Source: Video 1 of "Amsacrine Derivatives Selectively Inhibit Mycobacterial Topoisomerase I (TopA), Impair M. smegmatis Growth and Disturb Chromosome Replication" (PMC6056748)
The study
The authors test amsacrine, a drug known to act on eukaryotic type II topoisomerase and reported earlier to act on bacterial topoisomerase I (TopA), together with newly made derivatives, on purified TopA and on living Mycobacterium smegmatis.

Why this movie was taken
It is the amsacrine condition (120 µM) in a set that also includes XC-4, a derivative, at two doses and a 1% DMSO control. The strain is JH01, in which DnaN, the beta subunit of DNA polymerase III, is fused to EGFP. Green foci mark replisomes, the complexes that copy the chromosome; the fusion protein is merged with a grey transmitted-light (DIC) image of the rod-shaped cells. Cells grow in a microfluidic flow chamber (CellASIC ONIX, B04A plate) with a continuous supply of fresh medium containing the drug. The methods state one image every 10 min; no clock is printed. Single panel. Scale bar 5 µm.

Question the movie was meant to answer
How do the number, position and persistence of DnaN-EGFP foci, and the growth and division of the cells, behave over time in the presence of 120 µM amsacrine?

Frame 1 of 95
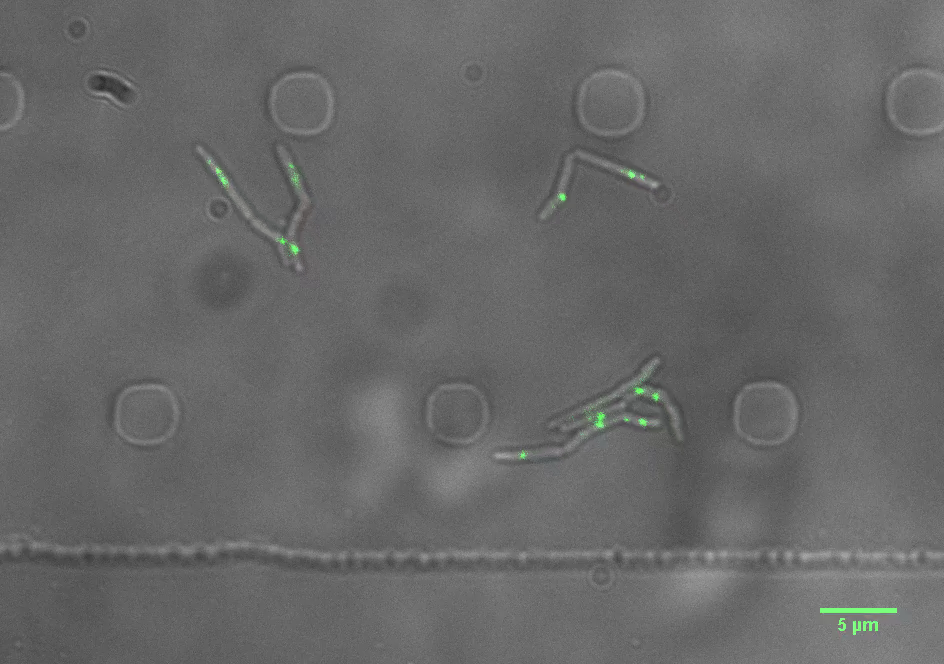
These are *Mycobacterium smegmatis* rods, which lengthen by adding wall at their poles, divide by a septum, and often snap into a V while the sisters stay joined at the new poles. During chromosome copying, DnaN sliding clamps load onto DNA behind the forks and hold the polymerase there. Clustered DnaN-EGFP therefore marks active replisomes, while free clamp gives a diffuse haze. Moving forks and RNA polymerases twist the DNA: gyrase removes positive supercoils ahead, and TopA, the only type I topoisomerase known in this species, relaxes excess negative ones. The experiment asks whether cells can start, sustain and finish replication, and keep growing and dividing, when amsacrine may block TopA.

The cells look like a population caught while replicating. Most have one compact focus or two close together, as expected for sister forks that stay together or briefly separate. The angled pair between the pillars is probably recent sisters, each already copying DNA, with foci nearer the outer, older poles than the hinge. The uppermost rod of the lower cluster has mostly grainy, dispersed signal, so it may be between replication rounds. The rods are slender and roughly 5 µm or longer, without obvious swelling or lysis. One frame cannot show drug effects, and prior exposure time is not given.

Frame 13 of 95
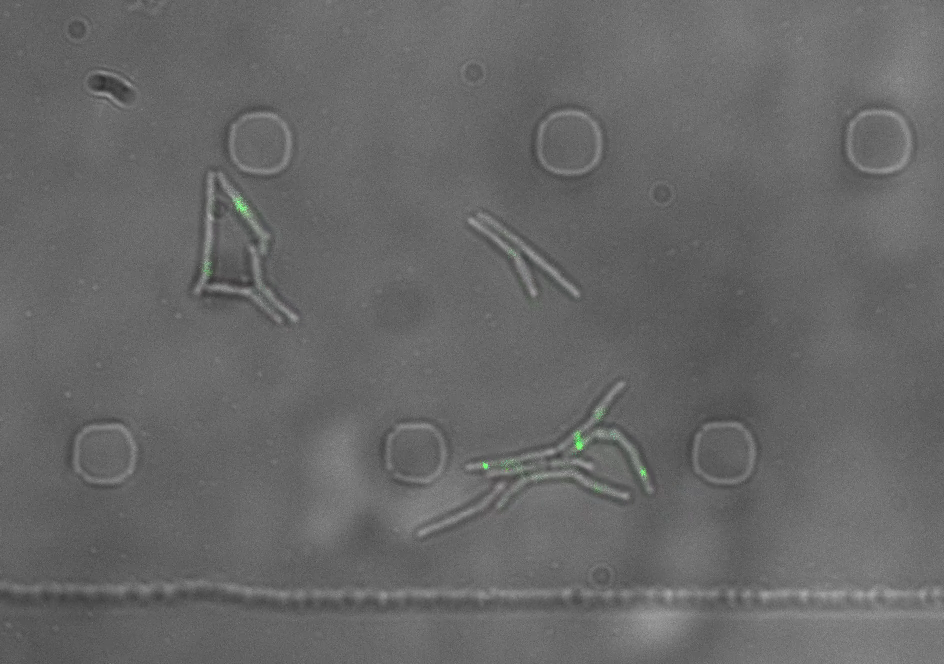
The cells keep growing in 120 µM amsacrine and still assemble new replisomes: over two hours, each sister of the angled pair lengthens by about 40%, a doubling time near 4 h, as the pair folds nearly parallel. In the left cluster a long rod bends to a right angle within about 30 min with DnaN foci in both arms, and another later parts where its ends slip past each other, so cells are probably dividing too. Any block to TopA has not yet shut down metabolism or wall synthesis.

Replication is turning over. The uppermost rod of the lower cluster, earlier judged between rounds, goes from dispersed DnaN to compact foci, supporting that reading. Its curved neighbour loses its foci, shows haze for about 50 min while other cells keep bright foci, then regains them, as expected if clamps unload at termination and reload at a new initiation.

Both sisters of the folding pair also lose their foci, almost together, as do several other cells. This late loss coincides with a field-wide change of focal plane, so much of it is probably focal; reappearance at new positions would favour completed rounds in the sisters.

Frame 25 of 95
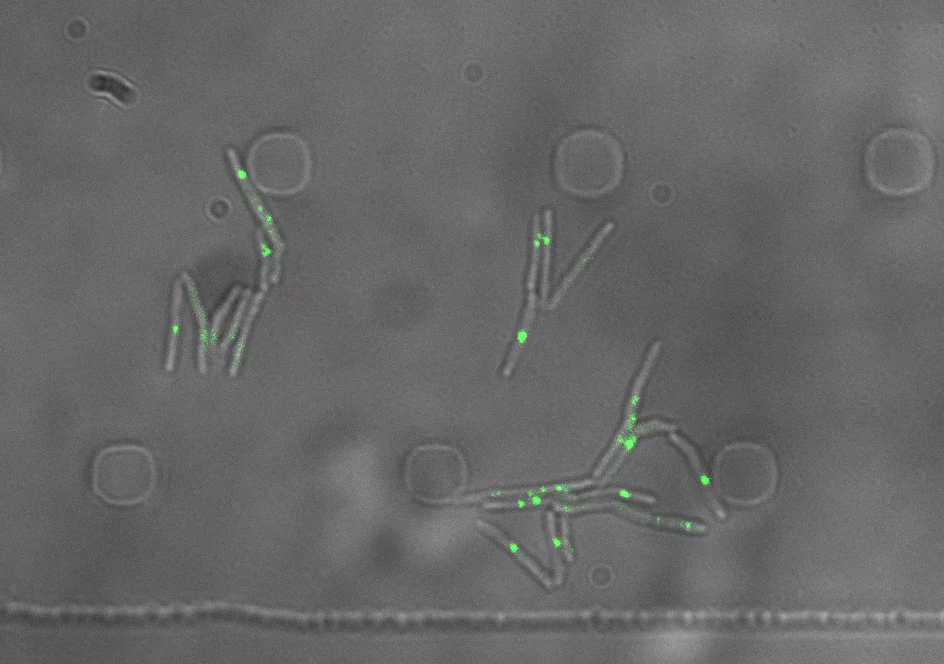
The cells complete the cycle in 120 µM amsacrine: they divide, and the daughters start copying DNA again. The straight sister between the pillars regains two separate DnaN foci within 10 min, one in each half where there had been one near mid-length, and about 30 min later snaps within 10 min. Its bent partner regains a compact focus later, after about 40 min, soon has foci in both halves, and develops a constricted joint rather than a sudden snap. Two cells are therefore becoming four. A rod of the left cluster and the long lower-left rod of the lower cluster also snap, and their daughters fold back toward each other. The curved rod becomes sharply hinged, probably another division.

Foci that return at new positions, on either side of mid-cell, favour completed rounds and new initiation on separated chromosome copies over collapsed forks or refocusing alone. They appear before the snap, so new rounds probably begin in each half before the wall visibly separates. Sharpness varies with focal plane, so one daughter's late haze need not mean termination. Any TopA inhibition is thus not yet blocking initiation or division, though slowing cannot be judged without the control.

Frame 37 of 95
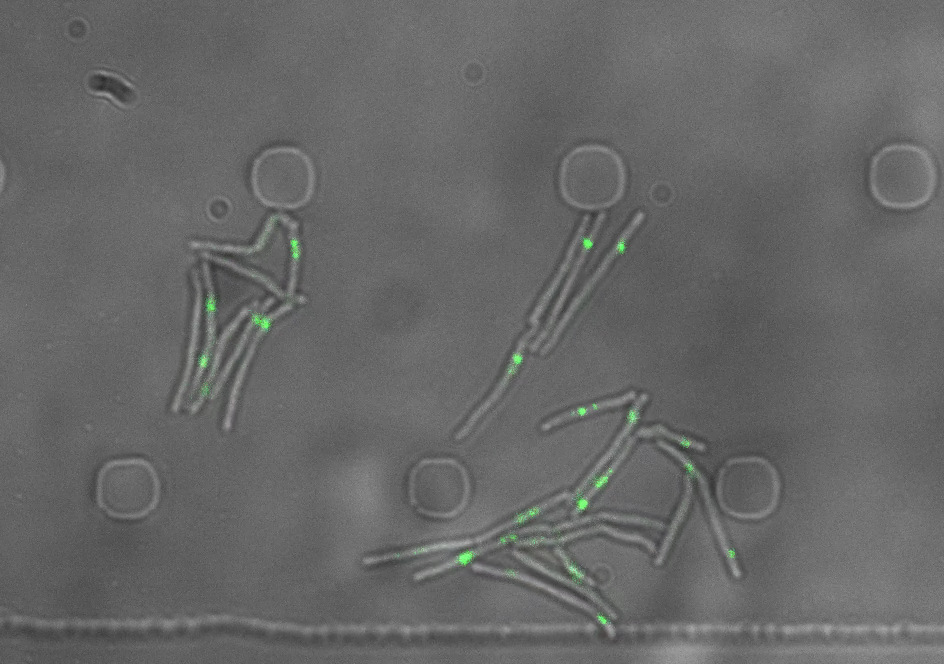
The cells keep cycling in 120 µM amsacrine, with growth, replication and division still coupled. The four granddaughters between the pillars do not divide, but each lengthens by roughly 40–65% over these two hours, little if at all slower than the 3–4 h doubling typical of this species elsewhere. The daughter left hazy last time regains a compact DnaN focus within about 20 min, so its replication had not stopped for good.

Division continues in other cells. The lower cluster's upper rod carries foci in both halves before it snaps and folds, supporting replication starting before the wall separates. The lower-right rod loses its foci before snapping, then one daughter shows a focus soon after, so initiation probably varies relative to separation. That daughter later goes dark, as do several others, through completed rounds, fork loss or focal shift. The cells stay slender, with no filamentation or lysis, so any TopA inhibition is still tolerated.

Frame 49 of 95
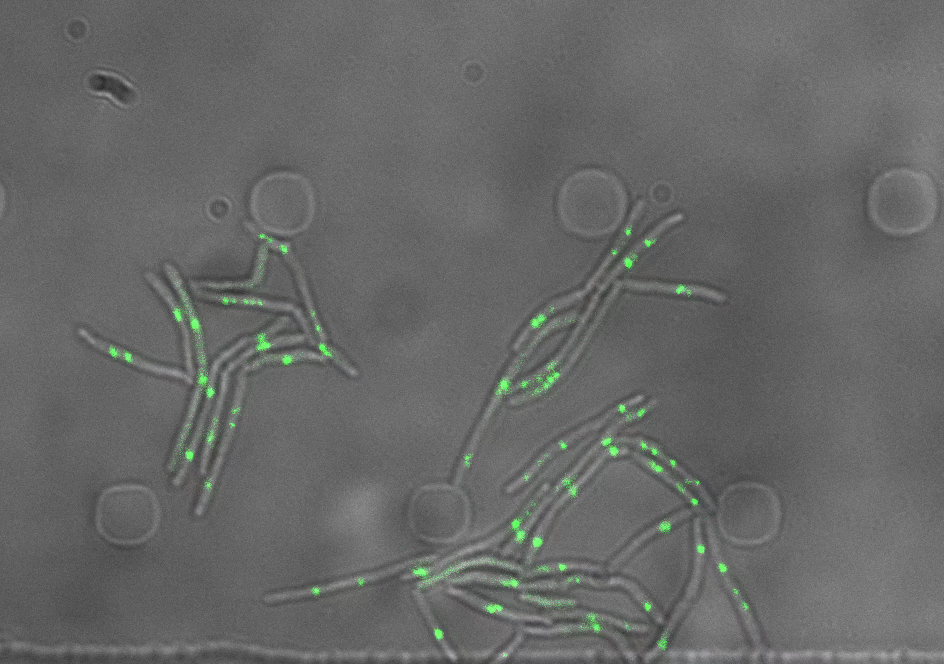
The cells enter another wave of division and reinitiation, so 120 µM amsacrine is still not blocking the cycle. The granddaughters between the pillars begin to separate, and one of them finally snaps, sending its outer daughter sideways, about 5 h after its own parent snapped. That is longer than the roughly 2.5 to 3 h that replication plus the gap between rounds takes in drug-free cells (PMC6761567). Division was therefore late even though the cell kept elongating; adaptation to the chamber could explain this as well as the drug.

Rods that had gone dark recover, which favours pauses between rounds over permanent fork loss. A left-cluster daughter swings out without foci, then forms one and soon a close pair, probably sister forks separating. A lower-cluster daughter also swings out dark, then gains two widely spaced foci.

More cells now hold several foci: the parallel rods near the right pillar go from about one each to short rows of three or four, helped partly by a better fluorescence focus. They may be replicating two chromosomes before dividing, separating sister forks or overlapping rounds. Drug-disturbed replication could also multiply foci, but continued growth and slender shape argue against severe arrest.

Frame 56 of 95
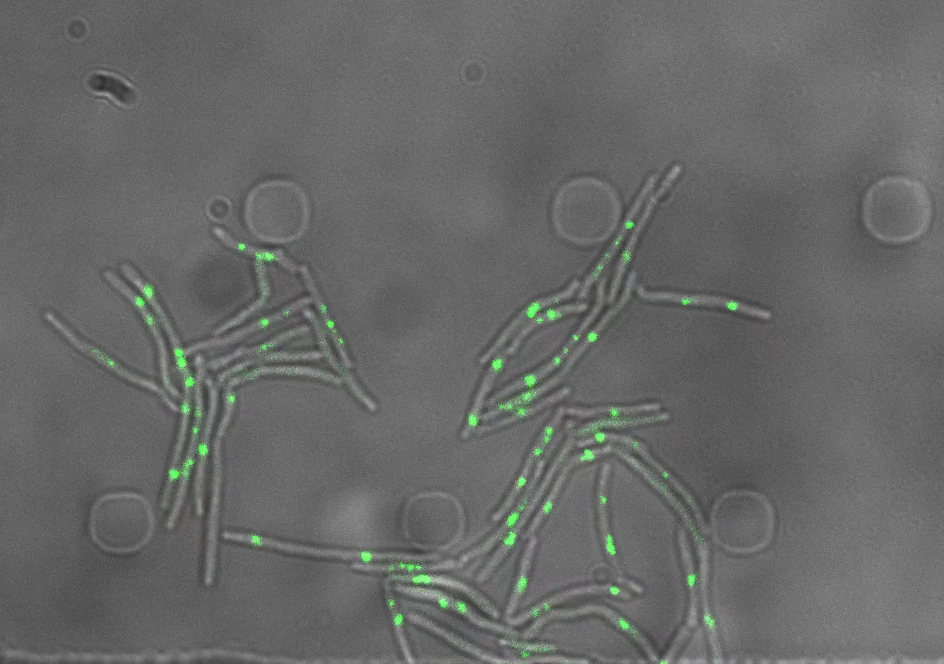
The cells carry on dividing in 120 µM amsacrine, and DNA copies appear to be moving apart before the next division. The daughter that had swung sideways near the upper pillar lengthens by about 30% in 70 min, which would give a doubling time near 3 h. Its close DnaN pair separates to over a third of the cell length, probably as sister forks part or as new replisomes form on separated origins.

Two other rods divide. The long one reaching the lower central pillar snaps within 10 min and folds back against its sister; the other, in the lower cluster, bends sharply at mid-length. Both carried foci in each half beforehand, so replication was again underway before the walls parted.

Rows of foci along the parallel rods thin to haze over the last 10–20 min, and one left-cluster rod goes dark while elongating. Completed rounds are plausible, but fork loss or focal shift remains possible. The cells stay slender, with no sign of arrest.

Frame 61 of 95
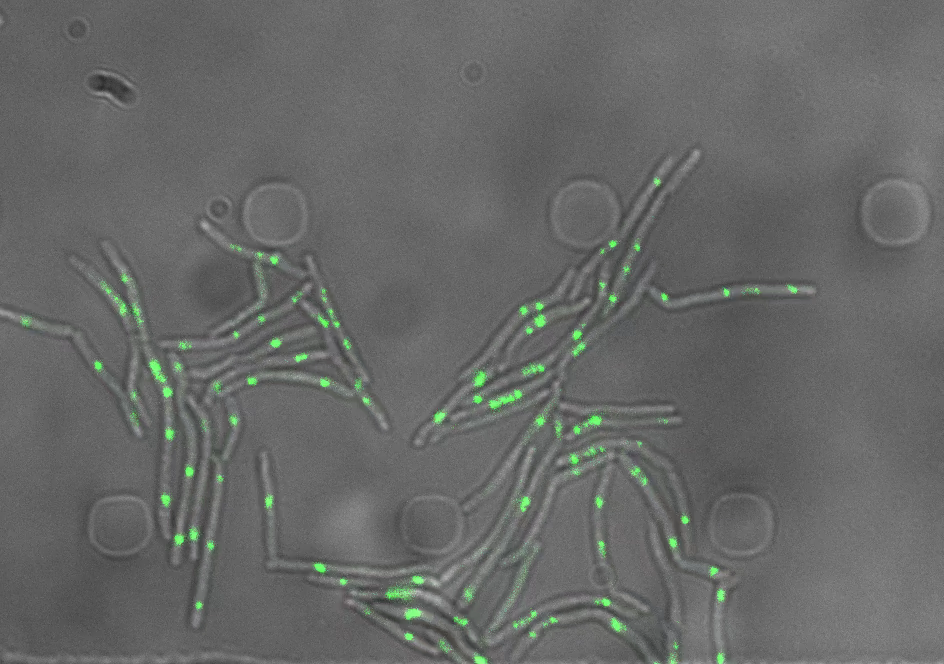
The cells are still dividing after about ten hours in 120 µM amsacrine, and several re-form replisomes around the time of division. The outermost left-cluster rod shows only DnaN haze at first, gains two separated foci within 10 min, then hinges about 30 min later with a focus in each half, so replication apparently restarts in both future daughters before the wall parts. The long rod left of the lower central pillar also has one focus per half before it bends; its outer daughter swings through about a right angle in 40 min.

The left-cluster rod that had gone dark bends near its upper end, and foci reappear in its long lower part only in the last 10 min, favouring a pause over permanent fork loss. Two lower-cluster rods meanwhile lose compact foci, one just after separating, probably at termination. Focus counts in the sideways daughter jump between one and four, so focal drift makes its number unreliable. Nothing indicates arrest.

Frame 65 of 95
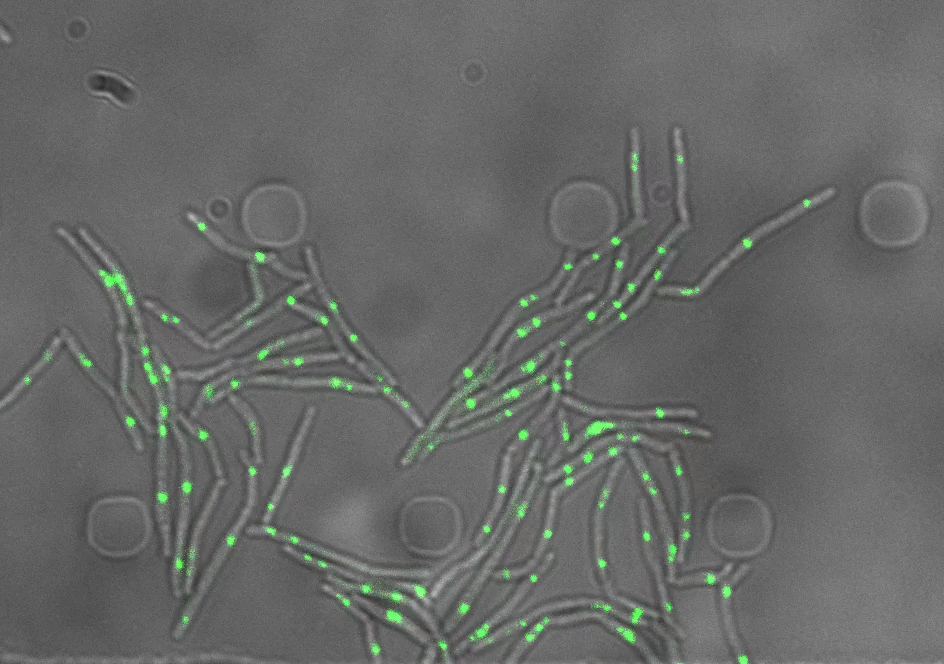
The cells keep dividing at about 10.5 h in 120 µM amsacrine. The two long rods passing the right upper pillar snap within about 10 min of each other, and each outer daughter carries DnaN foci. This near-synchrony suggests closely related cells on similar cycles. A left-cluster rod snaps in the last 20 min, its outer daughter holding two foci, and a neighbour below bends sharply.

Replication restarts elsewhere: the dark rod beside the lower central pillar gains two separated foci within 10 min, and both persist for the next 30 min, as expected if two chromosomes begin copying. Conversely, a lower-left rod of the parallel bundle loses its bright focus to lasting haze, probably termination with clamp unloading, though fork loss is possible.

The sideways daughter settles at three separated foci, one in its short bent inner stretch and two in the long outer stretch, so its earlier variable count was probably partly focal. The cell is about 14 µm long by now, having grown by about 20% in 40 min, a doubling time of roughly 2.5–3 h. Growth shows no slowing.

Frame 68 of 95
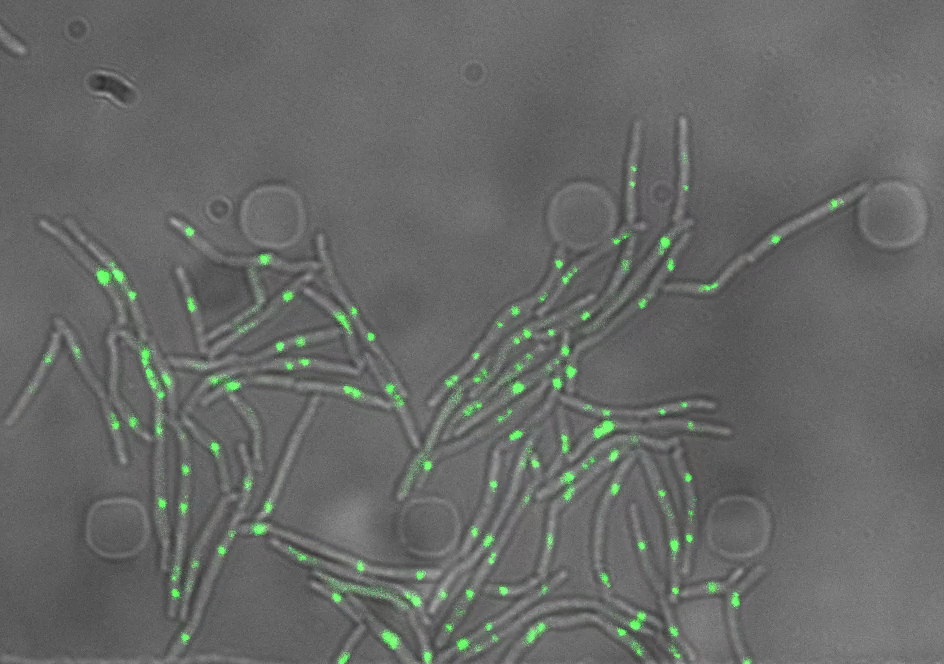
The cells keep growing and remodelling their replisomes at about 11 h in 120 µM amsacrine. The left-cluster daughter that had just snapped swings nearly upright, mostly within 10 min, and its close DnaN pair becomes one focus, probably sister forks rejoining. Of the two upright daughters beside the upper pillar, which lengthen by about a tenth, the right one goes from one focus to two separated foci.

Other rods lose replisomes: one above the bottom edge, left of the lower central pillar, drops from a row of foci to haze with one focus near its inner end in the last 10 min, as expected if some rounds finish, though forks could also have collapsed. The hazy rod of the parallel bundle has not reloaded clamps in 30 min, so its pause continues.

The sideways daughter, its tip now at the right pillar, develops a notch about 40% of the way along from its inner end. One focus lies in the inner part, at its bend, and two lie in the outer part, so both prospective daughters are already replicating. The notch may be a septum or buckling against the pillar; unequal daughters would be usual for mycobacteria (PMC5871693).

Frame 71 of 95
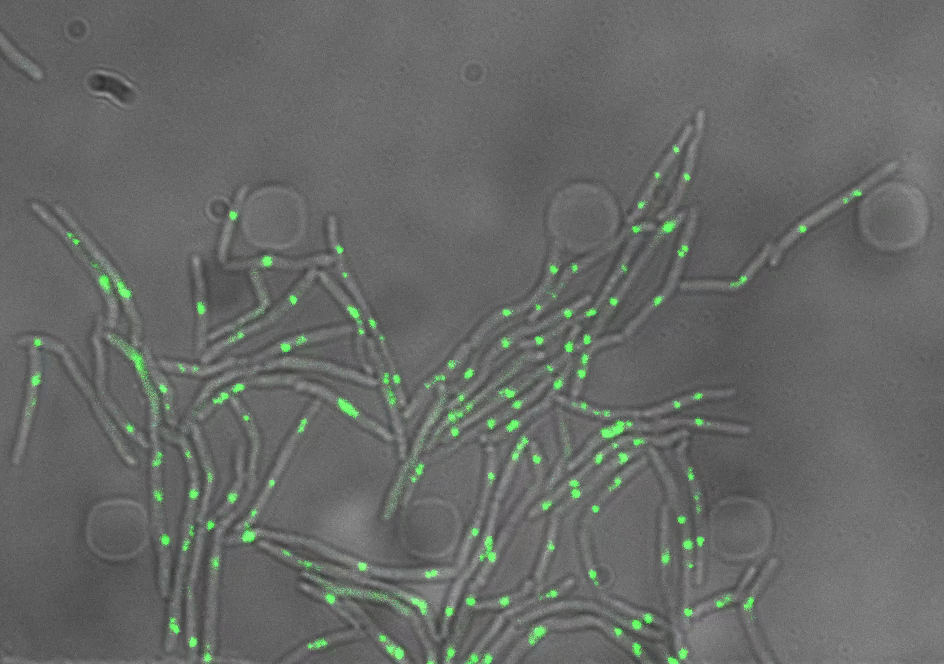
The cells still divide and reload replisomes at about 11.5 h in 120 µM amsacrine. The notch in the sideways daughter becomes a clear break, its two parts slipping past each other end to end. This favours a septum over buckling, and each part carries DnaN foci. The division comes about 3.5 h after this daughter itself snapped free. A rod beside the upper-left pillar also hinges sharply, its outer half swinging upright mostly within 20 min, with a focus in each half before and after.

Replication restarts in other rods. A hazy one in the parallel bundle gains two separated foci within 10 min and keeps them, and a mostly dark rod left of the lower central pillar gains two in the last 10 min, probably on separate chromosome copies. A left-cluster rod instead drops from two foci to haze, consistent with termination, though fork loss is possible.

The bundle's persistently hazy rod has now gone more than an hour without reloading clamps. In drug-free cells of this species the gap averages only about half an hour (PMC6761567), so this one is long and leaves room for a drug-induced delay in this cell, though one cell cannot establish that.

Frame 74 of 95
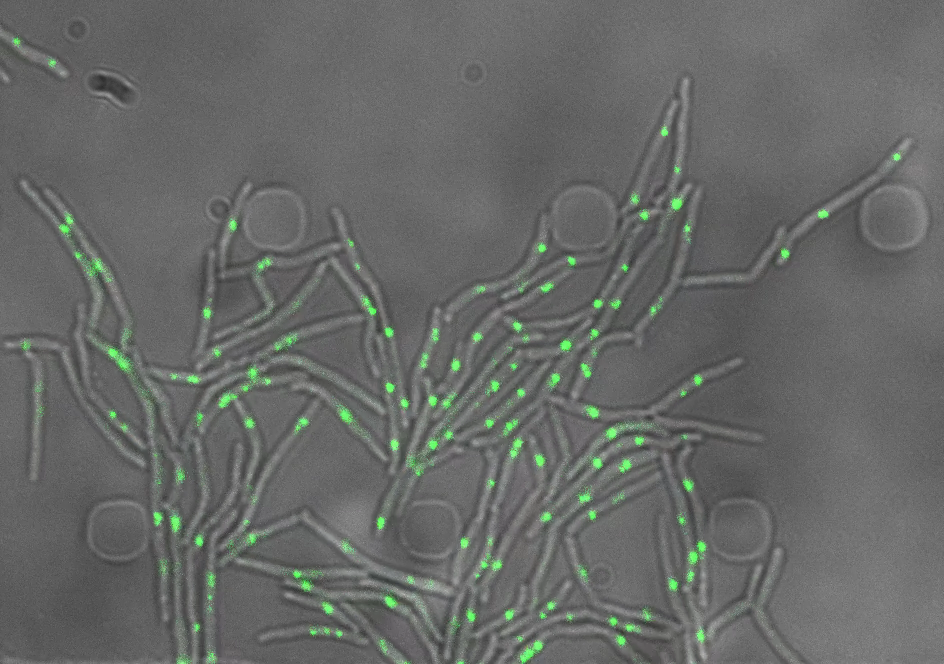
The bundle's long-hazy rod ends its pause at about 12 h in 120 µM amsacrine: it stays diffuse until the last 10 min, then forms a compact DnaN focus near its outer end. A gap of about 1.5 h that ends in apparent reloading argues against lasting arrest, though a drug-induced delay remains possible. A hazy rod left of the lower central pillar also gathers separate foci within 10 min, probably as new rounds begin.

Just above it, a long rod snaps within 10 min; one half keeps a compact focus for most of the interval, while the other's bright focus breaks up into haze. In the bundle, another rod parts, leaving one daughter with two foci.

The two parts of the sideways daughter now diverge. The inner part loses its focus and stays dark for 20 min, consistent with termination, fork loss or focal shift; the outer part briefly dims, then shows three separated foci. Such sisters need not keep step.

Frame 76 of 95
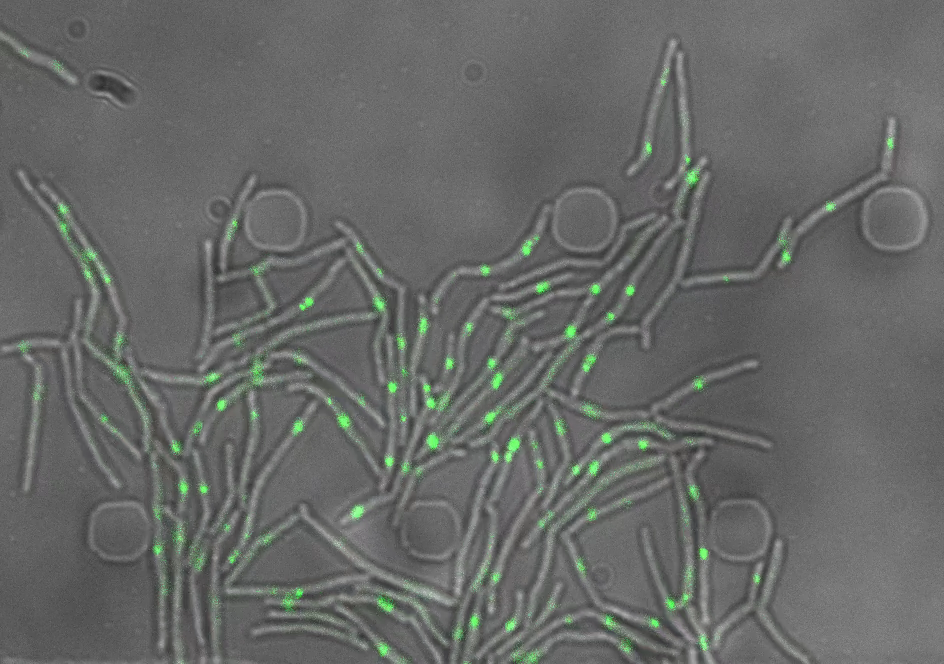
The cells keep dividing at about 12.5 h in 120 µM amsacrine, with DnaN foci already in both halves when the wall gives way. The rod beside the lower central pillar, probably the one that ended the long pause, has a focus in each half before it snaps in the last 10 min; its outer daughter swings aside carrying a bright one. If this is the same cell, its delay did not block reinitiation or division.

The sideways daughter's outer part also bends sharply against the right pillar. Separated foci on either side favour division, though buckling could contribute. Its dark inner part shows a faint spot at the end, a tentative sign of reloading. A rod below the upper-left pillar hinges too, again with a focus in each half.

Many other foci soften together in the last 10 min, including both in the isolated upper-left rod. A focal shift explains this more simply than widespread termination or fork collapse.

